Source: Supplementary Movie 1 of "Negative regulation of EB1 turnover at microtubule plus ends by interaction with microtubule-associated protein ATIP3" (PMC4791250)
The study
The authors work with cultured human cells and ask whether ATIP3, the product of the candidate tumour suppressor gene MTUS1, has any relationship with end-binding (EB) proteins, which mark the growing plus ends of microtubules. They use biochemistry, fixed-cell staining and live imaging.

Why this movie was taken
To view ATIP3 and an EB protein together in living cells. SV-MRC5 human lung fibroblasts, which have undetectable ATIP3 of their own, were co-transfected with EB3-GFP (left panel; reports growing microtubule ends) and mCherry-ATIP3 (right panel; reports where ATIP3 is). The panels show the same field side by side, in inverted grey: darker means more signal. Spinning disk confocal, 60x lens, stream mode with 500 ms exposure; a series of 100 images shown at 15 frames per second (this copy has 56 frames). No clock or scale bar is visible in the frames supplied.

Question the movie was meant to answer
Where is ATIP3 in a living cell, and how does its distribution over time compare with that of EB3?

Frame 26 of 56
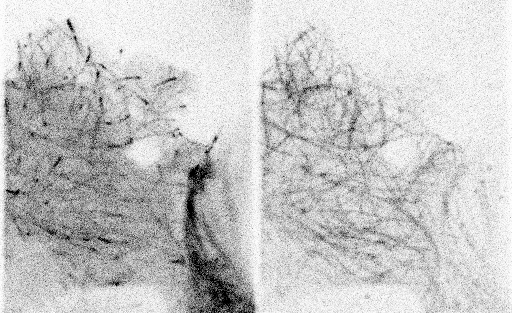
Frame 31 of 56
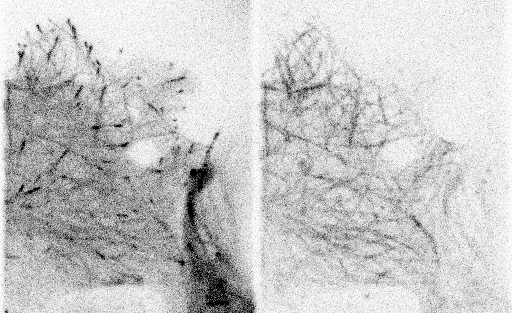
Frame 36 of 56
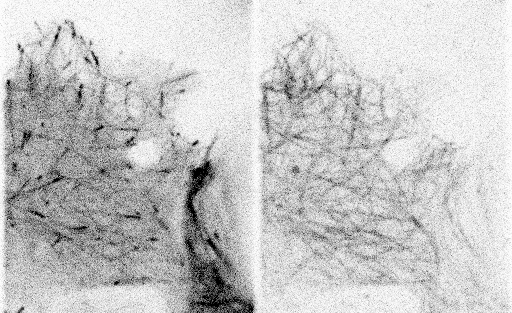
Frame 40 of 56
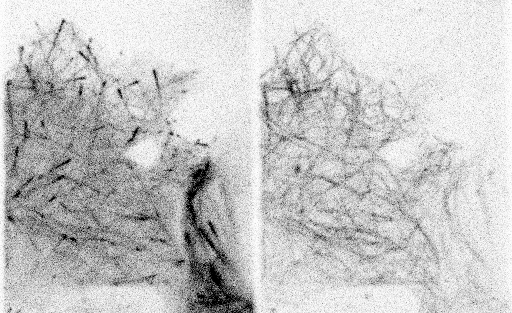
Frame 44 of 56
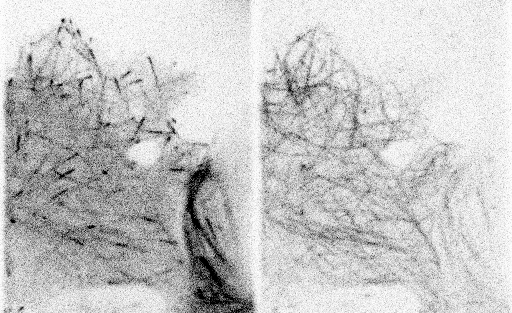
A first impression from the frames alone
EB3 is retained at, or repeatedly returns to, one fixed spot at the cell-cell interface. Seen: a short EB3 dash lies just inside this edge around frames 23-25. A compact EB3 spot then sits at nearly the same place in frames 26-33, weakens or becomes intermittent around frames 35-44, and is clear again in frames 46-56. Known: a normal EB comet is lost soon after growth stops, and ends can be captured at cortical or adhesion sites. Inference: the spot may be a capture site where one end keeps growing slowly, or where successive ends arrive. It outlasts every comet followed in the notes, and none of them describes it. ATIP3-marked filaments run through this area, so a capture site fed by ATIP3-coated microtubules is possible. An immobile EB3 aggregate or a piece of the neighbour's membrane is the main alternative.

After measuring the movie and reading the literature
Two microtubule tips park at one edge spot
At one point on the edge of one fibroblast facing its neighbour, two growing microtubule ends arrived from different directions and stopped, and the end-marker EB3 stayed there, brightening and dimming, to the end of the movie, which looks like ordinary arrest of tips at the cell edge.

EB3 marks microtubule ends while they grow, so a spot of EB3 that stays put needs explaining. The first reader saw one at the edge of a fibroblast beside a neighbouring process. It is real, once, in one cell. Blob signal is at background to frame 19 and above 40 in all 35 frames from 22 to 56, within about 0.3 µm. Fourteen other points on the same interface, measured alike, are above 40 in 0-14% of those frames.

Its start is visible. One comet comes from the upper left, turns at the edge, slows about threefold and stops by frame 25. A second, separate at frames 24-25, comes from the left and stops on it by frame 28. A dash beside the spot at 39-40 may be a third; the brightening at frame 46 has no visible source. So convergence of two ends is shown. 'Retained' is supported; 'repeatedly returns' is not shown after that, because the spot dims near frames 37 and 45 but never vanishes.

A stopped comet should fade within a few seconds: the paper gives an EB1 decoration time of about 2.7, presumably seconds, in HeLa. A dwell of 35 frames, nominally 1 s each, therefore suggests slow or restarted growth, or new ends. That is inference; single microtubules are not resolved inside the spot.

Several things count against a stronger reading. A speck outside the cell also changes brightness, so an EB3 cluster is not ruled out by dimming; what counts against it is absence before the first comet came. Other loci in the same cell also hold EB3 for long periods, so the behaviour is not special to this contact. EB3 and ATIP3 do not co-vary at the spot, and a smaller drop in ATIP3 below it existed before it formed. Nothing marks an adhesion, junction or capture complex, and a passive pocket in the edge would look the same. The role of ATIP3 is untested, as no ATIP3-free control exists, and no other movie shows the site.

The paper uses the movie to show that ATIP3 stays off growing tips. Its figure of this cell, S2A, is one early still with an inset elsewhere; Fig. 4B concerns cortex access in fixed cells. I found no mention of parked EB3. Slow, persistent growth of tethered ends at the cell margin, cortical capture with short growth phases, and several comets reaching one adhesion are published. This is a sound observation of ordinary cortical behaviour, and low in novelty.

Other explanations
1. After the first arrivals, one end stays parked and alternately grows and pauses, with no later arrivals: about 15%. For: signal never below 41, no feeder at f46. Against: dash at f39-40 on its left side. A and B are both real, so a single end from the start is excluded.
2. Immobile EB3 cluster left by, or waiting for, the ends: about 9%. For: fixed place, never vanishes. A static off-cell speck also fluctuates (0-72, mean 34), so brightness change does not exclude a cluster. Against: absent to f19, appears as comet A arrives, shape follows arriving dashes.
3. Overlying piece of the neighbour: about 4%. Against: pale gap and both comets come from the main cell. The f46 rise could be this.
4. Noise, drift, focus or display effect: about 2%. Against: 14 control points on the same interface stay low.
Capture site versus passive barrier is not separable.

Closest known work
Nearest: PMC4995097 (opened in passages). Plus ends tethered at the cell margin show persistent but slow growth, EB3 growth about 2.5 times slower than centrally, at cortical complexes by focal adhesions. Same: EB3 ends slow and persist at the margin. Differs: HeLa, TIRF, known molecules, population data.
PMC1971230 (opened in passages): in myoblasts most microtubules reaching the cortex stop and enter a captured state of short growth and shrinkage, dependent on EB3. Differs: tubulin label, no single shared site.
PMC11217342 (opened in passages): several EB3 comets counted at individual focal adhesions. Differs: adhesion marked, optogenetic.
PMC12661437 (seen in search only): EB3 has high propensity to form condensates; a lead for the cluster rival.
Left as new: only the single example, two ends converging on one spot beside a neighbouring fibroblast in an ATIP3-expressing cell. Searches for junction tethering and repeated contact targeting gave nothing closer.

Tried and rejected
Complete loss and return of the spot: my earlier claim, withdrawn; blob signal never falls below 41 and bout count is threshold-dependent. Rhythm: no repeat peak in autocorrelation. ATIP3 rise driving EB3: no co-variation. Unique in the cell: rejected, other loci are occupied in 86-100% of frames 22-56 at the same threshold with a slightly larger window, though it is alone among 15 points on this interface. Dash C as source of the f46 rise: rejected. Excluding a cluster by brightness change: rejected, the off-cell speck fluctuates too. A first edge control mis-traced the gap at the spot and was replaced by a check.

